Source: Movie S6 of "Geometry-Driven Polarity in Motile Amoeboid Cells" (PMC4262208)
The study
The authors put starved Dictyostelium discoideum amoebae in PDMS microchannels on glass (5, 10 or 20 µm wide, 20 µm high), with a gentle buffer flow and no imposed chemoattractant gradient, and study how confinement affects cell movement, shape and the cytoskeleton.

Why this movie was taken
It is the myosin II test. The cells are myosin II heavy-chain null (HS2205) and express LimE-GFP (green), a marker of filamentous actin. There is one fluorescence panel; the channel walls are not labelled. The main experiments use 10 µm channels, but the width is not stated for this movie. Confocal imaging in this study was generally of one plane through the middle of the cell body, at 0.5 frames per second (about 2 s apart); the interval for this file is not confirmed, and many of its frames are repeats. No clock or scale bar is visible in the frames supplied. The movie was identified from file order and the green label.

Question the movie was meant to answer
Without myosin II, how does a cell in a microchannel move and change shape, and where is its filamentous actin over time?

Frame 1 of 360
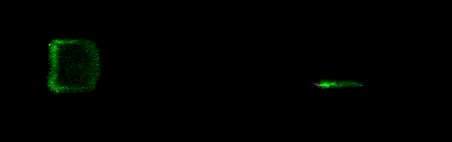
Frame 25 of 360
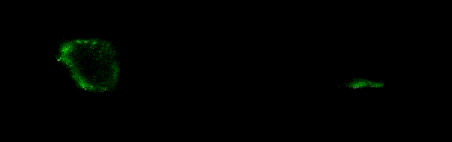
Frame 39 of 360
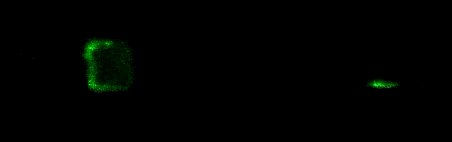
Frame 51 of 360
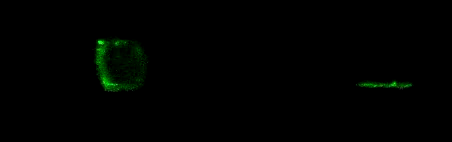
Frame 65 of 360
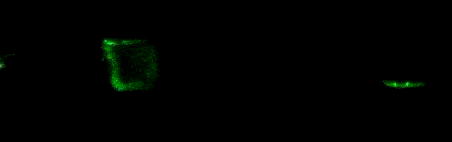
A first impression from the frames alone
Persistent crawling with F-actin concentrated at the rear and little at the front. Seen in frames: the U or crescent of LimE stays at the rear and sides throughout, while the advancing front is weak and late on hardly exceeds the interior. Established knowledge: crawling Dictyostelium normally has its strongest LimE signal in leading pseudopods, and blebs, a low-actin alternative, usually need myosin II. Inference: a front that is both actin-poor and myosin II-independent calls for another driver, such as thin actin assembly below detection, actin at the floor or ceiling, internal or osmotic pressure, or flow.

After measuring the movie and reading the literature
Myosin-lacking amoeba advances with rear-heavy actin
One Dictyostelium cell lacking myosin II glides steadily down a channel with actin filaments dense at its back and sides and sparse at its front, a pattern the authors had already plotted.

The cause of the front's advance cannot be tested here: there is no nucleator marker, drug treatment, flow reversal or z-stack of a null cell. The result that tests it most directly also goes the wrong way for the usual view: front actin signal did not rise with front speed, and was weakly lower when the front was faster (r -0.33 to -0.45, borderline).

The pattern itself is real in one cell. A Dictyostelium cell without myosin II moves along a channel at about 0.94 px per frame without reversing. Rear and sides outshone the front in 360 of 360 frames at most settings, and in 338 of 360 at the strictest threshold. The rear is not a clear maximum: it about equals the rear half of the sides (0.93 to 1.13). A second null cell, a sliver on one wall, was brighter at its rear in 73 of 95 frames. The front is not empty. It begins as a band three times brighter than mid-cell and later merges into a brightening interior while the visible area shrinks, which a changed optical section could produce.

A sparse front is not special to the mutant. In the one wild-type actin movie the sides outshone the front in 261 to 274 of 274 frames. The authors describe a less dense leading cortex, dense wall-attached actin, and movement that needs no myosin II. Thin front actin is therefore my preferred reading, but inferred. Floor-level actin is a fair rival, since the wild-type 3D view is brightest at its lowest surface. Flow is unlikely because walkers go both ways, although the second cell here moves the same way at nearly the same speed.

The finding is in the source paper. Fig S2A shows a null walker with a nearly empty front for 8 minutes, strong sides and a variable rear; S2B shows a bright rear arc and faint front. The text calls null walkers similar to wild type.

One small remainder survives, narrowed. Rear relative to rear-side actin was about 1.0 in one null cell and 0.45 to 0.73 in one wild-type cell. Fluorophores differ and the number is one each, so it is a lead. The nearest other work opened reports a formin-built rear cortex, yet null cells immotile under agar, and uropod actin in wild-type cells in tight channels. Measuring many null and wild-type walkers with one marker would settle it.

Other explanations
1. Front actin mainly out of plane, at the floor: about 20%. For: wild-type 3D view has its strongest LimE at the lowest surface; in-plane area shrinks and interior brightens. Against: paper says 3D agrees with 2D, wild type only. Untested in a null cell.
2. Myosin-independent pressure or osmotic advance: about 10%. For: weak front LimE and its negative correlation with speed. Against: smooth advance, 0.6-1.5 px/frame, no jumps, though smoothing and the unconfirmed frame interval could hide short blebs; front band early.
3. Buffer flow pushing the cell: about 3%. For: second cell moves the same way, 338 to 430 px in 95 frames, about 0.97 px/frame, nearly the same speed. Against: paper reports about equal numbers with and against flow; cells at left linger (a check kymograph). Flow direction in this movie is unknown.
4. Display artefact: about 2%. Clipping hides dim signal but would not give a two-fold rear/front ratio by itself.

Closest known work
Nearest: PMC4262208 (the source; opened, passages and figures). Same strain, marker and channels; S2 plots the same pattern. Left as new: only the rear versus side comparison between genotypes, one cell each.
PMC7849737 (opened, passages): wild-type actin increases at uropod and wall contacts in 2x2 um channels; mhcA-null cells move slowly in 5 x 3.5 um channels. Differs: cAMP, Lifeact, no null actin image in passages read.
PMC4598863 (opened, passages): formin A rear cortex; null cells unpolarised and immotile under agar. Differs: flat confinement, opposite motility.
PMC12849310 (opened, passages): anterior actin polymerisation drives rearward flow, myosin II inhibition minor. Differs: detached cells.
PMC5800805 (opened, passages): SCAR/WASP pseudopods versus contractility-dependent blebs.
PMC5051935 (abstract only): confined blebbing affected by myosin II activity.

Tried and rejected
First interior measure was contaminated by the thick rear band late on; replaced by line profiles and a forward window. Fixed 7-px rim replaced by rims scaled to cell height at 5 threshold/width settings; this removed the claim of a rear maximum. A first run of that test returned nothing. Front LimE versus speed: 11 lags and three edge thresholds; negative at zero lag, borderline. Simple bleaching does not explain the lost front contrast: interior rises and summed signal rises to about frame 200. Front/interior not compared between genotypes, because the wild-type interior is far brighter.

